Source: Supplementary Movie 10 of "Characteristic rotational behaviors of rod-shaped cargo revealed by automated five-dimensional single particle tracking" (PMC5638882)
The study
The authors build a microscope method that follows the x, y, z position and the two orientation angles of single gold nanorods, and use it on transferrin-coated nanorods interacting with living A549 human lung cancer cells.

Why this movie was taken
It is one of the additional live-cell tracking examples. The image is greyscale parallax-DIC, without fluorescence. A wedge prism splits the light so that the same sample appears twice, as an upper and a lower half-plane image; one nanorod therefore gives two spots, one above the other. The distance between them reports height: it grows when the rod moves up towards the objective and shrinks when it moves down. An autofocus loop can move the objective to bring the rod back into focus, so the background may shift too. Each spot's bright and dark intensities depend on the rod's orientation. Cell structures are also visible, unlabelled. Most experiments used 40 × 80 nm rods and 33 ms exposures; this movie's frame interval and scale are not stated.

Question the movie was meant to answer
How do the nanorod's position and orientation change over the recording, and is there any change in its type of motion?

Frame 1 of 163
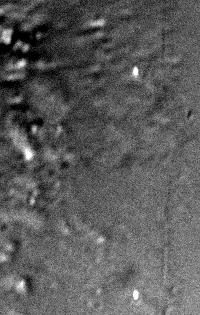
A living A549 lung cancer cell is being probed here through one gold nanorod coated with transferrin, the cell's iron-carrying ligand. In work on many cells, transferrin binds its receptor, gathers in clathrin-coated pits and enters in vesicles that shed their coats and fuse with early endosomes; kinesin and dynein can then haul these along microtubules, and much of the receptor recycles to the surface. A rod carries many ligands, so it may bind several receptors at once, which would restrain its turning. Its position and tilt together should help separate free tumbling, tethering at the membrane and directed transport.

The cell's thicker, organelle-rich part probably lies to the left, where refractile granules, likely vesicles, lipid droplets or mitochondria, crowd together; the smoother area is probably thin peripheral cytoplasm, grading into bare glass. The rod sits away from the granules, near this apparent margin, and appears as a matched pair of spots, one per half-plane. Both are compact and mainly bright, so the rod held, or averaged to, an orientation favouring the bright component during this exposure. The spacing of the pair sets the starting height. One frame cannot tell whether the rod is membrane-bound, already internalised or moving.

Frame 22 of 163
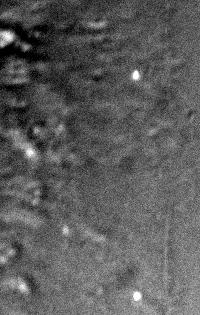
The nanorod is held in place but at first makes brief large swings, then settles into small wobbling. Its paired spots shift only slightly, and their spacing narrows and widens without a lasting trend, so there is no clear net change in height. A rod this small, loose in the medium, would be expected to wander off quickly, so it is probably anchored through transferrin receptors at the membrane, or already confined in a nearly stationary vesicle. The anchor leaves real play: both spots turn dark at frame 2 and again at frame 9, each for one frame, and the lower one is part dark at 12 and 13. From frame 14 both stay bright and vary only in size. Further receptor bonds may have formed and narrowed the play, though one quiet stretch cannot show that; turning within an exposure, or slight defocus, could also contribute.

The cell around it remains active. In the organelle-rich region, one group of granules takes on a ring-like outline early and keeps it, while neighbouring granules shift slightly, probably through cytoskeletal jostling or small vertical movements. The rod shows no sustained run, so motor-driven transport is not evident yet.

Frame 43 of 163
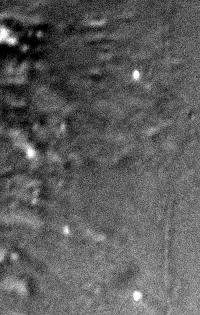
The rod remains anchored while the organelles across the cell keep rearranging, so its stillness reflects a local restraint rather than an inactive cell. Its paired spots stay almost in place and their spacing changes only slightly, without a trend, so there is no sustained climb, descent or lateral run. Around frames 29 to 33 the upper spot shrinks, then recovers by frame 36, with no lasting displacement. This could be a brief tilt within a loose receptor tether or a slight focus change; it is too small and short-lived to count as a new type of motion.

The ring-like granule group noted earlier does not keep its outline: it becomes two bars by frame 36, then a diffuse patch by frame 43. The refractile cluster above it also resolves into two neighbouring bodies, a change matched in the other half-plane image. These are probably vesicles or droplets shifting or turning through focus, jostled by the cytoskeleton; fission cannot be established.

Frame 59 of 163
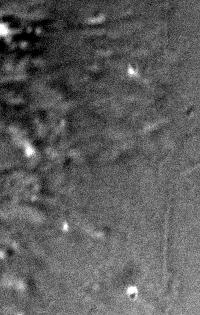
The nanorod breaks from its steady pose and turns through a large angle, and unlike the single-frame swings at the start, this turn lasts several frames. It is bright until frame 52, apart from a brief mixed look at 50. At frame 54 its two images disagree, one still mainly bright and the other dark, which suggests an out-of-plane tilt; from 55 to 58 both are dark, and at 59 both are mainly bright again with a dark part. The rod has therefore swung away, held that pose briefly and swung partly back, beyond the small wobble seen before.

Around the turn the rod also moves a short way toward the organelle-rich side, less than half the width of its spot but somewhat more than the drift of most of the field, and stays there. Pair spacing varies with pose but shows no lasting change, so no net height change is evident. Probably some transferrin–receptor bonds let go or rearranged, leaving a looser tether, or a vesicle carrying the rod was tugged by a motor. One small step cannot separate these or establish directed transport. In the organelle-rich region, the diffuse granule group becomes two bars by frame 47 and is diffuse again at 59, so it fluctuates on its own schedule and the rod's turn is probably local.

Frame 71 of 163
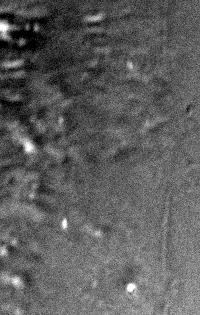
The nanorod turns once more, then settles into a restrained and probably tilted pose, so its earlier swing looks like an episode of re-seating rather than a switch to free tumbling. At frame 61 both images are part bright and part dark. From frame 63 both are mainly bright again, but the upper one weakens while the lower stays strong. That lasting mismatch fits an out-of-plane tilt, though unequal focus between the halves could contribute. Pair spacing fluctuates without a trend, and much of the rod's small displacement is shared with the surrounding organelles, so no climb or motor-driven run is evident. Transferrin–receptor bonds have probably re-formed in a new arrangement, or the rod is wedged differently in a pit or vesicle.

In the organelle-rich region, the diffuse patch becomes two parallel bars again by frame 63 and stays so. This return favours organelles turning or moving through focus over fission; little changes around them, so the movement is probably local.

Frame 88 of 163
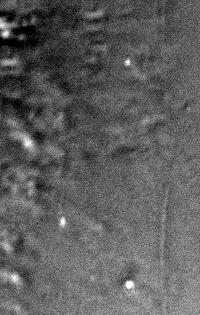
The nanorod stays tethered and wobbles about its new pose, so the earlier large turn has given way to restrained motion rather than free rotation. Its lower image remains bright throughout, while the upper one fades at frame 77, brightens at 79, dims at 82 and is clear again at 88. The mismatch I called lasting is therefore intermittent: the rod probably rocks in and out of a tilt, although small focus changes could add to this. Neither image turns dark, so no second large swing is evident.

The rod's small displacement is shared by the surrounding organelles, and its pair spacing hardly changes, so the cell is not visibly hauling it sideways or moving it in height. A few transferrin–receptor bonds with some slack would behave this way, as would a snug pit or stationary vesicle. The cell's refractile granules keep shifting locally: the brightest cluster changes from one dominant body to two, probably by moving or turning through focus.

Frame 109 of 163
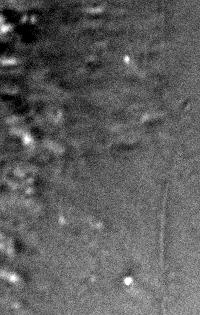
The nanorod remains tethered but tilts further than the gentle rocking of the last interval, then springs back. Its upper image dims through frames 95 and 99, is part bright and part dark at 102, and is bright again by 105, while the lower stays bright. Since only one half-plane image changes contrast, this is probably a brief out-of-plane tilt rather than full rotation, though unequal focus could contribute. Its return to much the same pose suggests that transferrin–receptor bonds, or a snug vesicle, gave without being lost.

The rod's small displacement matches that of nearby peripheral structures, and its pair spacing is unchanged, so neither motor-driven travel nor a height change is evident.

In the organelle-rich region, the brightest cluster's two bodies become one dominant body again by frame 95, favouring granules turning or moving through focus over fission. A compact body nearer the rod's lower image also dims by frame 95 and stays dim, probably by a similar shift.

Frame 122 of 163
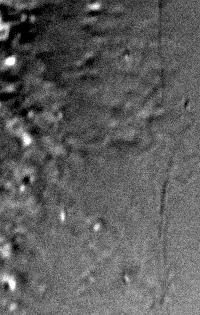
The nanorod now turns through large angles again, so the tether is allowing more than the brief tilt seen last time. Its upper image becomes half dark at frame 113 and fully dark at 115, while the lower stays bright but shrinks, which fits an out-of-plane tilt. Both are bright again at 118 and 120, then by 122 both are faint with dark and bright parts, a second abrupt reorientation. The rod stays almost in place, so transferrin–receptor bonds or a vesicle probably still hold its position while its orientation loosens.

From about frame 118 organelles and peripheral structures sharpen or reverse contrast together across the field, which indicates refocusing rather than a cell-wide response. Pair spacing stays nearly constant, so if the autofocus was following the rod, the rod may have changed height with its membrane or vesicle. Focus could also contribute to the dimming at 122. Correspondingly, my earlier readings of steady spacing as no height change hold only where the background focus was stable.

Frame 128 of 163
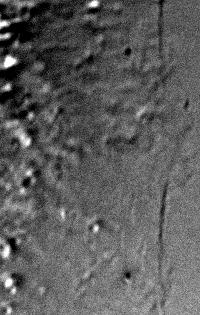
The nanorod now reorients from one frame to the next while staying in place, so its motion has shifted from rocking around a preferred pose to repeated large-angle turning at a fixed site. At frame 123 its upper image is bright and its lower one faint; by 125 the lower is dark and the upper mostly dark; both weaken at 127, and both are compact and dark at 128. The granule nearest the rod's lower image keeps its bright contrast, and the cell background is nearly steady from frame 124, so refocusing alone cannot explain these later changes. This also makes real reorientation the likelier cause of the dimming at 122.

Pair spacing and position show little net change, so the rod is not visibly transported. In a companion movie of this study, turning that resumed together with travel after a still period was read as the vesicle being cut off from the membrane, so scission into a roomier vesicle is one good explanation here. Fewer transferrin–receptor bonds, letting the rod pivot at the membrane, would look the same so far. Neither scission nor bond loss is visible, and turning within an exposure may be averaged.

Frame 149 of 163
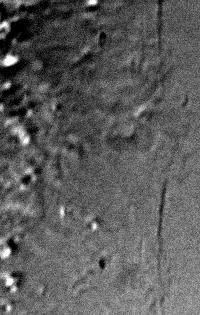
The nanorod leaves its fixed site and travels toward the organelle-rich side, the first clear translocation in this movie. It hardly moves until frame 131, covers about three of its spot widths by 135, rests from 136 to about 145, then creeps farther the same way by 149. The nearby granule and peripheral structures move far less, so the rod is not simply carried along with the cell.

Turning and travel change together. Both images are bright at 129, and during the run their contrast changes almost every frame, the upper mostly bright and the lower mixed or dark. As the rod stops at 136 both turn dark and hold that pose through 147, so the resting rod is also rotationally locked. Soon after it begins to creep on, both images flip bright at 148 and dark again at 149. Pair spacing shows no clear net change.

An internalised vesicle hauled inward, probably by dynein, would fit this run, locked pause and restart; dynein drives most long inward moves of early endosomes in other cells (PMC3167862), and transferrin-coated nanorods inside endosomes also turn in abrupt steps during runs and pauses (PMC11304332). The small inward step around frame 54 to 59 may have been an earlier tug. However, release, a brief membrane excursion and rebinding remain possible, since neither vesicle nor microtubule is visible.

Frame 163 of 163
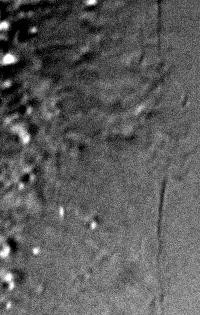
The nanorod is now carried deep toward the organelle-rich side, a long, nearly straight run that strengthens the case for motor-driven transport. It covers about eleven of its spot widths from frame 149 to 163, fastest from 152 to 157, almost stalls from 157 to 160, then runs on, without reversing. Neighbouring granules and peripheral structures barely move. Rebinding after a random excursion would be unlikely to give such persistence, so an internalised vesicle pulled inward, probably by dynein on a microtubule, now fits better; neither is visible.

The rod keeps turning as it travels. Its images are mostly dark through 154 but partly bright at 150 and 153, disagree at 155, and are bright in the lower image from 157 to 159, while it slows and stalls. Both are part bright and part dark at 160, bright at 161, weak at 162 and bright again at 163. So it holds a pose briefly in the stall and reorients around the restart, much as it did around the earlier pause. Motors may be exchanging, the vesicle may be passing an obstacle or changing tracks, or the rod may be turning inside it; torque from motors that can slide in a vesicle membrane is expected to dissipate (PMC9767927).

Pair spacing widens slightly near the stall and falls back by 163, but changing orientation also shifts the spot centres, so no net height change is shown. Overall, the cell has gone from holding the rod, through pivoting in place, to transporting it.

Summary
The A549 cell appears to hold the transferrin-coated nanorod, loosen its hold, then carry it inward. In other work, transferrin receptors capture such cargo, clathrin pits internalise it, and motors haul the resulting vesicles along microtubules; none of these structures is visible here, although the authors caption the movie as clathrin-mediated entry followed by intracellular transport. The rod makes single-frame swings at frames 2 and 9, then from 14 to 52 mainly wobbles around a preferred pose, drifting with the cell, so it is probably receptor-tethered or in a stationary vesicle. It turns sharply at frames 53–62, with a small inward step, then settles into restrained rocking until about frame 112. Large reorientations return at frames 113–115 and become frequent from 122 to 135. The rod stays at its site until 131, runs inward to 135, rests in one pose until about 145, creeps on, then makes a long run from 149 to 163 with a near-stall at 157–160. Neighbouring granules barely move, making dynein-driven vesicle transport the likeliest explanation. The frame interval is unstated, so times are frame numbers.

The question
The movie answers partly: the change in motion is clear, but its molecular cause and the exact angles and height are not. The rod goes from brief swings (frames 2–13) to restrained wobbling (14–52), through a transient turn (53–62) and renewed restraint, to large turns at one site (113–115 and 122–131), then directed travel (131–163, with a pause and a near-stall). It keeps turning as it travels: the one long fixed pose, dark in both images, is during the pause (136–147), with a flip to bright at 148 soon after it creeps on, and further turns through the last run. Pair spacing shows no sustained trend. The field refocuses around 116–124, however, so autofocus may have hidden a height change. Scale, calibration and objective position would be needed to quantify these.

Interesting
First, rotational loosening precedes travel (frames 113–131). Perhaps the vesicle is cut from the membrane, as the authors infer from regained rotation and travel in a companion movie, or receptor bonds are lost before motors engage. The sequence is clear; cause is uncertain, from one rod. Vary transferrin density, add free transferrin, block scission with a dynamin inhibitor, and track rods with labelled clathrin and Rab5.

Second, turning follows travel: the rod is locked during its pause (136–147), flips soon after it begins to creep on (148), turns repeatedly on the run, keeps a bright pose in the near-stall (158–159) and turns around the next restart (160). Transferrin-coated nanorods in endosomes elsewhere also turn in abrupt steps, with somewhat larger in-plane turns in runs than in pauses (PMC11304332). Motor exchange, obstacles or track changes could cause it, but the rod might turn inside its vesicle. I am confident of the turns but not their mechanism. Label microtubules and the vesicle membrane, image faster, and test whether turns coincide with track crossings or dynein inhibition alters them.

Third, a granule group in the organelle-rich region changes from ring to two bars, then alternates between bars and a diffuse patch (diffuse at 43 and 59, bars between and from 63). This could reflect organelles turning or cytoskeletal jostling; confidence is low because focus can mimic it. Use fixed-focus image stacks with mitochondrial, lysosomal and lipid-droplet labels, with and without actin or microtubule inhibitors.

